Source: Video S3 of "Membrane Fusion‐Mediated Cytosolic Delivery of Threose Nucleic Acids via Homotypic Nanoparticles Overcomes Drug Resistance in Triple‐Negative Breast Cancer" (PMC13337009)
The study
The authors coat poly-L-lysine/threose nucleic acid (antisense to AKT2) nanoparticles with membrane taken from MDA-MB-468 triple-negative breast cancer cells, and test how these particles enter cultured cells of the same line.

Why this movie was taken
It is part of a live FRET test for mixing between particle and cell membranes. The particle membrane shell carries DiO (donor) and the plasma membrane of the live MDA-MB-468 cells carries DiI (acceptor). Excitation is at 488 nm; the FRET channel shows sensitised DiI emission, expected only where the two dyes lie within about 10 nm. Here the cells were pre-treated with 10 mM methyl-β-cyclodextrin (MβCD) for 30 min to remove membrane cholesterol; companion movies show untreated cells. Single panel, confocal, 63× objective, taken to be the FRET channel alone (Video S4 is the merged view). Recorded for 5 min, 55 to 60 min after particles were added; no clock is printed and the frame interval is not stated. Scale bar 10 µm.

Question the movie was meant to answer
In cholesterol-depleted cells given the particles, is there any FRET signal, and if so where and how does it change over time?

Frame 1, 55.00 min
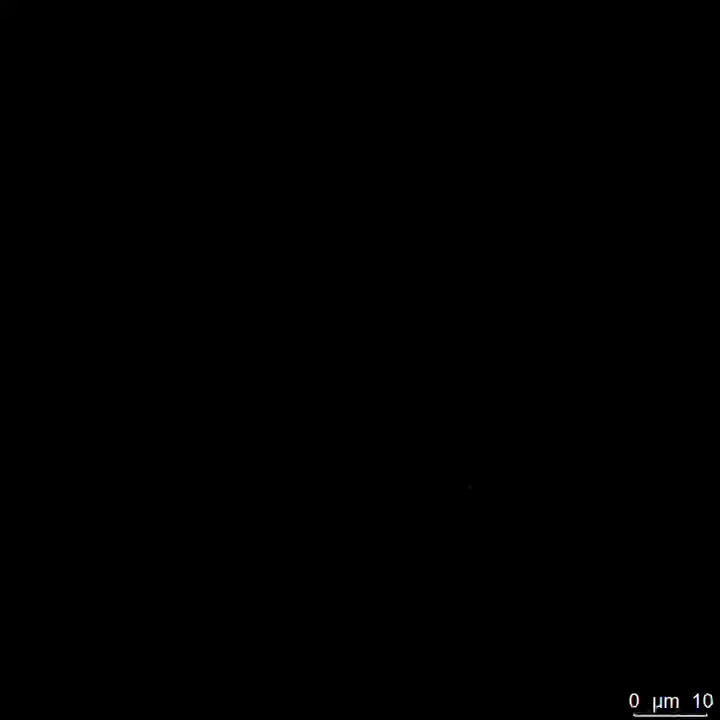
The MDA-MB-468 cells and the particles meet here as two membrane systems: a plasma membrane carrying DiI, and a shell of membrane from the same cancer line, carrying DiO, wrapped around a polylysine/antisense-TNA core. If the shell fuses with the cell, the lipids mix, DiO and DiI come within about 10 nm, and DiI emits energy passed on from DiO. A particle taken up with its coat intact should give much less, although tight contact with a DiI-bearing endosome wall might give some.

Cholesterol is what the experiment has removed. In other membranes it orders lipids, supports rafts and caveolae, and eases the sharp bending needed for fusion. Harsh MβCD treatment can also impair clathrin uptake, so lost FRET alone would not single out fusion.

At 55 min the cells show almost no sign of lipid mixing. No plasma membrane is outlined anywhere in a field about 98 µm wide. The FRET channel holds one very dim spot, about half a micrometre across. In the merged view of the same field it lies on a thick DiI patch at the edge of a strongly labelled cell. That view shows seven or eight round, labelled cells among many DiO particles, so neither partner is missing. Fusion is probably rare here, although weak contact or a signal below display would look similar.

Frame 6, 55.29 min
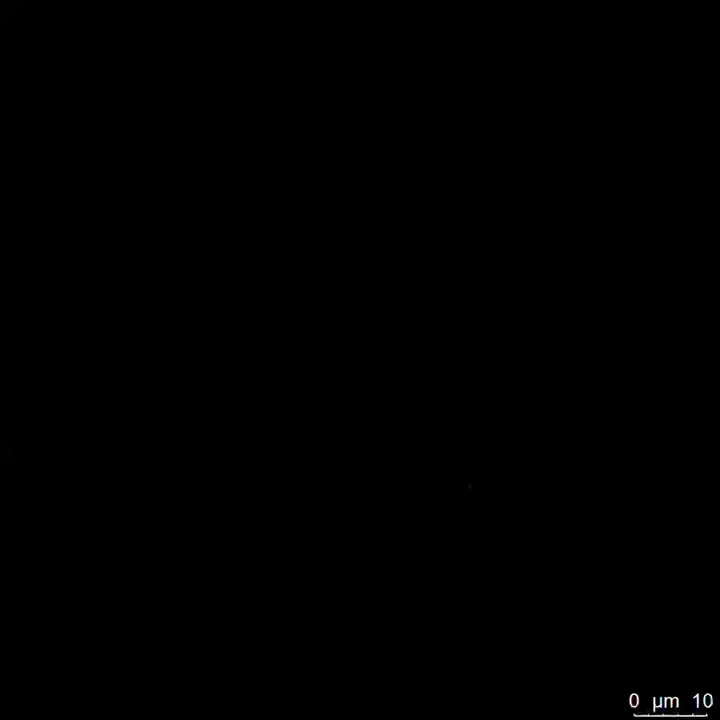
The cell and particle membranes give no new sign of mixing over these 17 seconds. The dim spot on the edge of the strongly labelled cell stays put, and a second, fainter one becomes discernible on a large DiI clump at the border of another cell. That second spot need not be a fusion event: the merged view repeats a single image throughout this interval, so it was probably present already and only emerged as the picture sharpened.

In other cell membranes, lipid dyes spread about a micrometre within a second or so. One fusion event at the plasma membrane could therefore flash and disperse between images. Many events over the preceding hour might leave DiO among the cell's DiI as a lasting outline, unless it became too dilute to detect. No such outline is seen, which fits little accumulated mixing after cholesterol removal.

Both spots lie on unusually dense DiI rather than on any obvious cluster of particles, so weak direct excitation of DiI is at least as likely as fusion.

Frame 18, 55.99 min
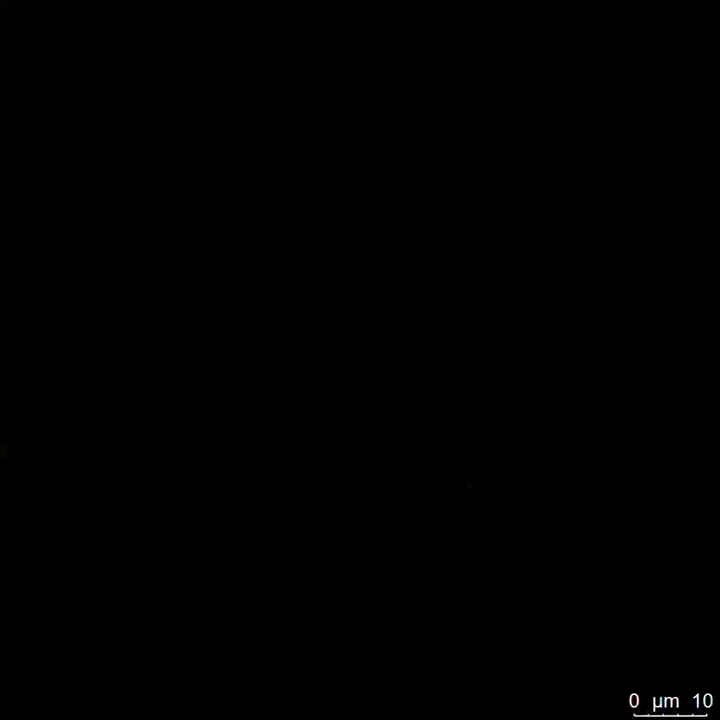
The particle coats and MDA-MB-468 membranes show no further mixing over these 42 seconds: the two dim spots keep their places and no cell outline appears. The merged view is still repeating its first image, so the steadiness is probably one moment shown for longer. It cannot exclude a slow change during the first minute.

One thing that could change over a longer time is cholesterol itself. Cells stripped with MβCD can restore some of it to the plasma membrane over tens of minutes to hours, by moving internal stores, taking up lipoprotein or making more. If enough had returned by now to restart fusion, DiO should already have begun to mix with the cells' DiI around their edges. That is not seen, but FRET does not measure cholesterol, so this cannot tell continued depletion from slow fusion after partial recovery.

The untreated cells at this stage already show a large, bright FRET mass at the edge of one labelled cell, so the assay can produce a strong signal.

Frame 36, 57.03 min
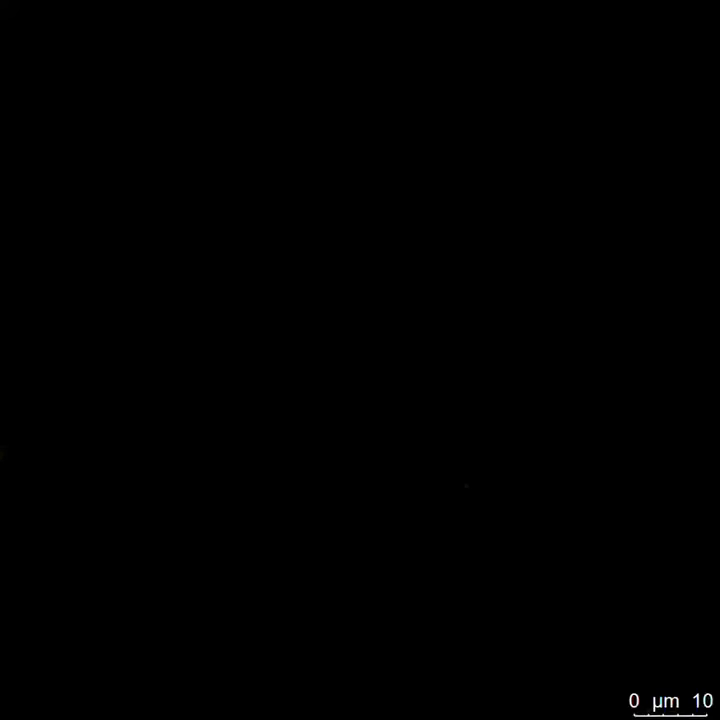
A new image finds the particle coats and MDA-MB-468 membranes no more mixed than before. The dim FRET spot has moved by about 0.4 µm together with the DiI patch beneath it, so it belongs to that cell's edge and is not a particle passing by. The faint signal on the other DiI clump remains, and no cell is outlined.

An hour after particles are added, fusion need not happen only at the cell surface. A coated particle taken up whole could still fuse from inside an endosome, whose membrane should carry DiI drawn in from the plasma membrane, and the mixed dyes would then stay together as a moving spot. The merged view does show small DiI spots inside several cells, probably membrane taken up by endocytosis. None of them gives detectable FRET.

Particles also seem scarce inside: DiO is dimmer in the cell interiors than in the medium. Few coated particles have therefore built up in endosomes, at least in this optical slice, which leaves little to fuse there.

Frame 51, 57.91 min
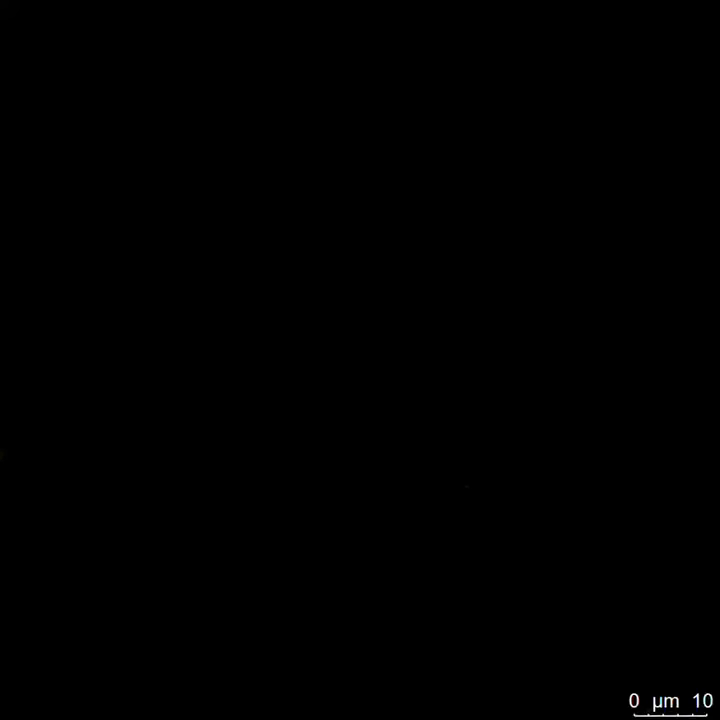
The particle coats and MDA-MB-468 membranes still show no spreading of lipid mixing. In the newest image the dim spot on the labelled cell's edge has lost about half its summed signal, while the faint one on the other DiI clump persists. No outline has appeared. By the same stage the untreated cells have a dotted FRET signal starting to trace one cell's edge, so the difference lies in mixing spread along the membrane.

The test does not need fusion to finish. In hemifusion, known from other membranes, only the facing lipid leaflets merge and no pore opens, yet dyes in those leaflets can already mix. Coated particles stalled at that stage on a DiI-labelled membrane should give some FRET, unless the few DiO molecules that leak across are diluted below detection. The near-absence of signal therefore cannot show at which step fusion stops.

Binding is not the whole answer either. In the merged view DiO gathers at cell edges, at roughly two to three times its level in the nearby medium around the weakly labelled cells, and less around most strongly labelled ones. Particles thus collect most where the acceptor is scarcest, which probably lowers the sensitivity of the test.

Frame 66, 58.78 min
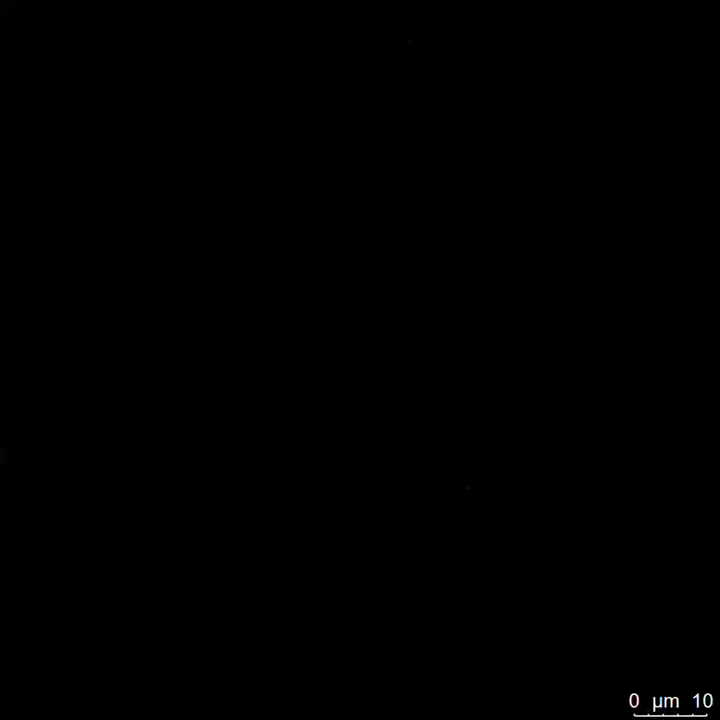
The cells' plasma membranes remain without a FRET outline, but a third very dim spot has now appeared, on a dense DiI clump at the border of a weakly labelled cell. The first spot has regained its signal. The new one could be a local mixing event, yet it is barely above black. The DiI beneath it was just as dense earlier, so a clump flickering across the display threshold explains it equally well.

In the untreated cells at this stage, dotted FRET runs around much of one cell's periphery. That contrast fits a need for cholesterol in fusion, though their display settings may not match.

Only the cells were pre-treated with MβCD, so the coats probably keep most of their own cholesterol, provided the drug was washed out before the particles were added. Cholesterol on the coat side alone may not be enough. There is precedent: removing it from target cells halved entry of SARS-CoV-2 pseudovirus, while removing it from the virus had no significant effect (PMC11784143). Particles here carry no viral fusion protein, so the parallel is only a guide.

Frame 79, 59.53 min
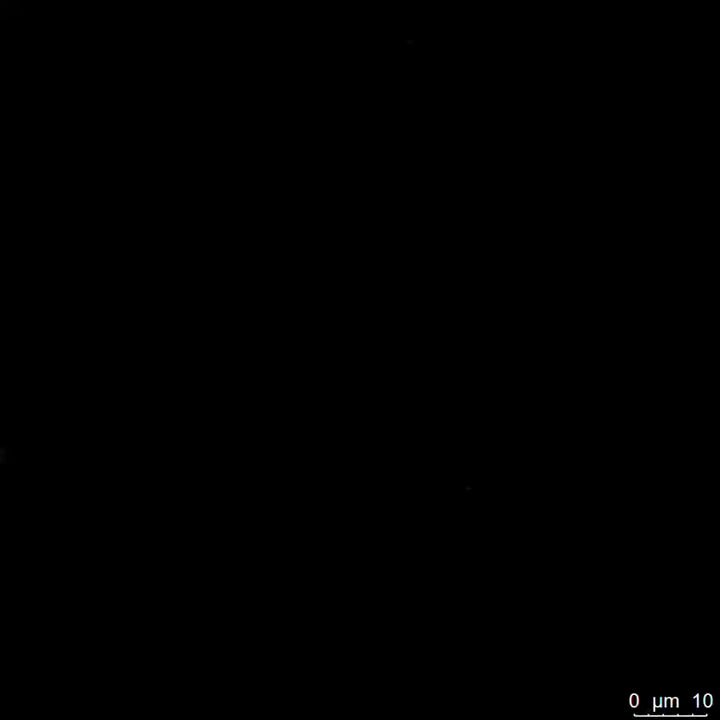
The cells' membranes show nothing further over these 45 seconds: all three dim spots stay where they were and no outline appears. The merged view shows the same image as at the last step, so the third spot has been seen at one moment only and its persistence is not established.

Where these spots lie says what they may be. In other DiO/DiI work, 488 nm light excites DiI weakly by itself, and DiO's emission tail reaches into the DiI channel. The spots sit on some of the densest DiI in the field, and the first shows no local excess of DiO. Direct excitation of concentrated DiI is therefore probably enough to explain them. It is not a perfect match, because one comparably dense DiI clump lying free of any cell gives no signal. The ordinary DiI-labelled membranes give none either, so the background was probably subtracted or falls below the display threshold.

The result remains consistent with fusion needing cholesterol in the cell membrane, but cannot establish it. Single-dye controls, and the return of FRET when cholesterol is restored, would be needed.

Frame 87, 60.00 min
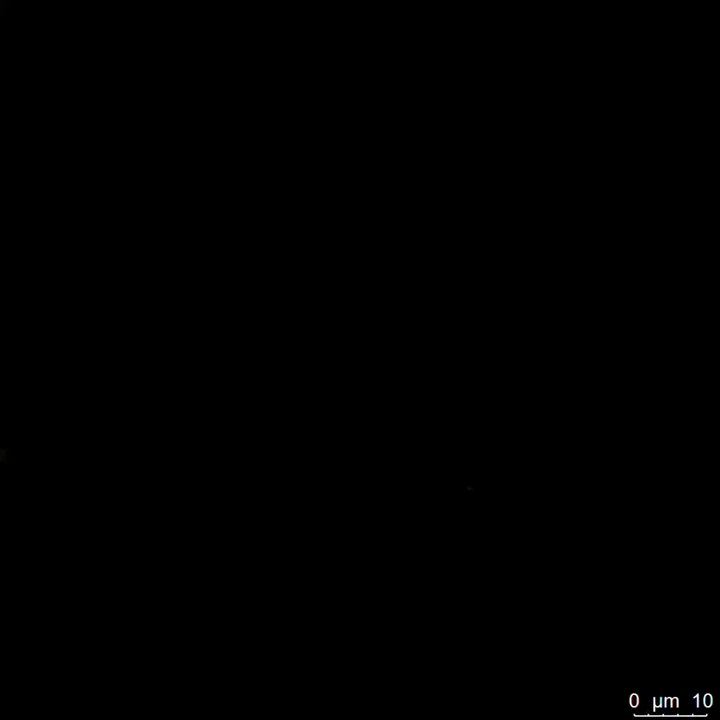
The particle coats and MDA-MB-468 membranes end the recording almost as they began, with very little sign of lipid mixing. In the last new image the third dim spot has gone, although the DiI clump beneath it remains, so it was a brief signal near the display threshold. The two earlier spots persist on their DiI patches, and no cell edge is outlined. The untreated cell by now has a dotted FRET outline around most of its periphery.

If fusion really is blocked, the cargo is affected too. Fusion at the plasma membrane would release the polylysine/antisense core straight into the cytosol, where it could reach AKT2 mRNA. An unfused particle would stay outside or enter an endosome, and polylysine is known for poor release from endosomes (PMC7685122), probably because its amines are already charged and buffer little acid. The merged view, with DiO at cell edges and little inside, fits particles mostly held outside. Cholesterol-depleted cells would then probably silence AKT2 less, but this movie measures neither delivery nor silencing.

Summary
The assay joins two membrane systems: DiI in the plasma membrane of live MDA-MB-468 cells, and DiO in the same-line membrane coating each polylysine/antisense-TNA particle. If coat and cell membranes merge, even only in their facing leaflets, the dyes can come within about 10 nm and DiI emits energy passed on from DiO. Beforehand, MβCD removed cholesterol, which in other membranes orders lipids and eases the bending needed for fusion.

From 55.00 to 60.00 min, the membranes gave very little sign of mixing across a field about 98 µm wide. No cell edge was outlined and no signal spread. One dim spot, about half a micrometre across, stayed on a DiI patch at the edge of a strongly labelled cell and shifted slightly with it. A fainter one stayed on a DiI clump at another cell's border, and a third showed on a further clump in one image only.

The merged view shows seven or eight labelled cells, with DiO particles gathered at their edges and few inside. Both partners are therefore present, and blocked or rare fusion is the simplest reading.

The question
FRET-channel signal is negligible but not zero: two or three tiny spots, all on dense DiI, reaching at most about 17 of 255 display levels. The main spot lost about half its summed signal near 58 min and then recovered. The third appeared near 58.7 min and was gone by about 59.7 min. Nothing built up. The merged view holds only five distinct images, the first repeated for nearly two minutes, so faster changes cannot be followed.

In the untreated movie, a bright FRET mass is present from the start and a dotted outline grows around one cell, from about 0.1 to 10 µm² outside that mass. The contrast fits a role for cholesterol in fusion. It is one field each, at different magnification and perhaps different display settings, and MβCD may also affect binding or uptake.

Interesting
First, the remaining spots may not be FRET. They sit on some of the densest DiI, and the main one has no local excess of DiO, so weak direct excitation of DiI at 488 nm is probable. One cell-free DiI clump of similar density stays dark, so I am only fairly confident. Single-dye controls and bleaching DiI to look for DiO recovery would tell.

Second, particles reach these cells without giving FRET. DiO at the edges of weakly labelled cells is roughly two to three times that in the nearby medium, and lower around most strongly labelled ones. Contact alone thus seems insufficient, but the acceptor is scarcest where particles gather most, which lowers sensitivity. Comparing FRET per bound particle on equally labelled cells, with and without added-back cholesterol, would test this.

Third, DiI spots inside several cells gave no FRET, and DiO was sparse inside. Some membrane has probably been taken up without particles fusing in endosomes; this is a guess. Tracking labelled TNA with Rab5 and LAMP1, and checking transferrin uptake after MβCD, would separate lost fusion from lost uptake.

